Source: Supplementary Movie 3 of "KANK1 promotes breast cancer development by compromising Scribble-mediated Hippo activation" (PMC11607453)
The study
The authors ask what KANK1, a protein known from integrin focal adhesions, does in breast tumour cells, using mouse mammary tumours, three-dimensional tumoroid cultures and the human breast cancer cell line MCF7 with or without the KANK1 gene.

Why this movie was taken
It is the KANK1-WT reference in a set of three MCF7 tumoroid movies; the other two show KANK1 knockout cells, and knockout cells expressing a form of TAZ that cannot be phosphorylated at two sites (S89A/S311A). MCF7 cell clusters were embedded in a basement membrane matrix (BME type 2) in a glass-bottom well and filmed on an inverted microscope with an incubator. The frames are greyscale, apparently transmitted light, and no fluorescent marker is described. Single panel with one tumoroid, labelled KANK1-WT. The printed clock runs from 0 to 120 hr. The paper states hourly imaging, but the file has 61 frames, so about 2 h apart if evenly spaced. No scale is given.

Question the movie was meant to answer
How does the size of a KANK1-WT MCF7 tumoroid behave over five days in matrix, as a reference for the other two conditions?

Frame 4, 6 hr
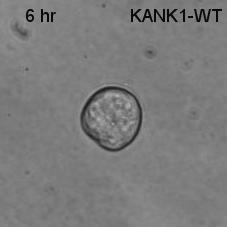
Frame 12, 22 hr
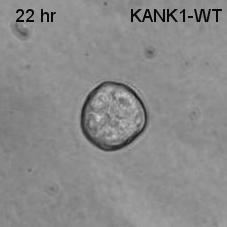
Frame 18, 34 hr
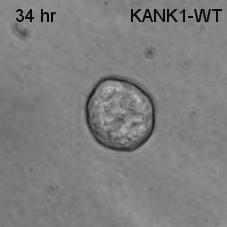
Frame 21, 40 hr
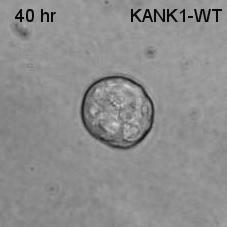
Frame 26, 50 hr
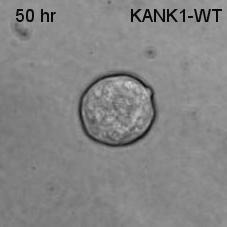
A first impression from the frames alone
A matrix speck moves steadily toward the tumoroid over five days, so the gel may be drawn inward. Seen: the small speck at lower left is not stationary. Across the contact sheets it moves up and right along a line pointing almost at the tumoroid, by roughly a fifth to a quarter of the tumoroid's diameter, while the larger blurred debris stays within a few display pixels. The upper-left ring particle also moves mainly rightward, by about half as much, although its path is less exactly radial. My earlier notes called all debris stationary. Inference: surface cells may be pulling the basement membrane matrix inward through integrin adhesions, giving a long-lasting contractile field around a tumoroid that looks passive and non-invasive. The fixed debris may lie on the glass or optics and so would not report gel motion. Established: contractile cell clusters can strain their matrix, and KANK1 is known from the rim of integrin adhesions, so this may be more relevant to KANK1 than size alone. Other explanations are gel settling, regional flow of the gel, or a loose particle. Displacements are read by eye from the sheets and are approximate.

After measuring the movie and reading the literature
Speck moves with whole-sample drift, not tumoroid pull
A speck beside the breast tumour cell cluster really does move towards it over five days, but all ten specks tracked around the cluster move the same way and seven of them move away from it, so the sample is sliding past dust fixed in the microscope rather than mainly being pulled inward.

What cannot be tested comes first: there is no mark on the glass, no tumoroid-free field and no myosin inhibition, so the physical source of the drift stays open.

The first reader saw a speck at the lower left creep towards a KANK1-WT MCF7 tumoroid over five days and suggested that surface cells draw the gel inward. The motion is real. Found in 57 of 61 frames, the speck moves 16 px right and 10 px up, nearly straight at the tumoroid, about a quarter of its starting diameter.

Its direction is a coincidence of where it sits. Eight further specks accompany the two the reader named. Ten of 10 move right and up; 3 of 10, all on the left, approach the tumoroid and 7 of 10 recede from it. One shared translation fits to 2.2 px, while radial motion alone leaves 10.7 px and has the wrong sign. The reader's own refutation criterion is met. In a blind control, synthetic specks of similar contrast with an inflow of 2-19 px were measured to 0.2 px, so a pull of the claimed size would have shown.

The still debris misled the reading. The same blob pattern occurs in all three MCF7 movies at different crop positions, with consistent offsets. It is dust in the light path and says nothing about the gel. Frame-to-frame jitter is shared among moving specks, clearly in y and weakly in x, but not with the dust; this favours stage or plate, an inference.

Some measurements go against a pure translation. It leaves misfit (chi2 51, 18 dof). A remainder of 1.8 px inward has permutation p=0.005, though its jackknife error is 0.9, automatic tracking gives 0.8 +- 2.0, and fainter synthetic specks without inflow read 1.0 px inward. The tumoroid follows the drift to about 84 h, then jumps 17 px left. PyMT KO has a nominal inward remainder of 3.0 +- 0.9 px, but its late motion is non-uniform and sheared.

Early in the companion movies, 4 of 4 specks (KO+TAZ), 12 of 14 (PyMT WT) and 16 of 19 (PyMT KO) share a direction, different in each movie or changing with time; MCF7 KO has only 3.

The paper uses these movies only for growth. Spheroid traction work already subtracts mean drift before seeking inward motion, and stage drift in multi-sample imaging is known. Real centripetal matrix motion is described for invasive MDA-MB-231. For this one tumoroid, the finding is an artefact of uncorrected sample drift; nothing new is established.

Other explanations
1. Contractile inflow as the main cause (about 1%): 7 of 10 specks move outward, and a blind control shows inflow of that size would be found. 2. A small inward part under the drift (real and cellular, about 7%): for it, residual 1.7-1.8 px inward, permutation p=0.005; against it, jackknife SE 0.87, automatic tracker 0.8+-2.0, upper-left speck only 0.3, carried by lower-left 4.7, left 4.2 and upper-right 3.0; and the blind control with fainter specks reads 1.0 px inward when none was injected. Unequal track windows, height differences or gel shear would do the same. 3. Whole gel drop sliding or settling as the physical source of the drift (about 25%): not separable; shared y jitter favours stage/plate. 4. A lone loose particle: excluded, 10 specks share the motion.

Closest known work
Nearest: PMC7192581 (opened at passages): spheroid traction method subtracts the mean displacement to remove stage drift before projecting towards the spheroid; the same confound, removed by the step the first reading lacked. PMC11355451 (opened): stage relocation in multi-sample time-lapse causes jitter and drift of the region imaged; same kind of artefact, other cells and microscope. PMC13768457 (opened): MDA-MB-231 spheroids in BME-based matrix draw landmarks inward at mean 2.9 and 47.1 micrometres/h; a genuine pull, in an invasive line. PMC10875056 (opened): MCF7 spheroids in agarose push beads outward. Left as new: nothing established.

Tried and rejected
First injection control gave the tracker the true path when inflow was present, so it was partly circular; replaced by the blind one. There, specks at contrast 14 were found in 4-7 of 8 cases with errors up to 1 px, and at contrast 9 in 0-1 of 8, so very faint specks cannot be judged blind. Unguided tracking of the real movie gave the same common vector with fragmented tracks. Isotropic, constant-radial, 1/r and affine terms lowered chi2 only from 51 to 35-37 and robust scatter from 0.48 to 0.45 px. No usable physical scale was established.

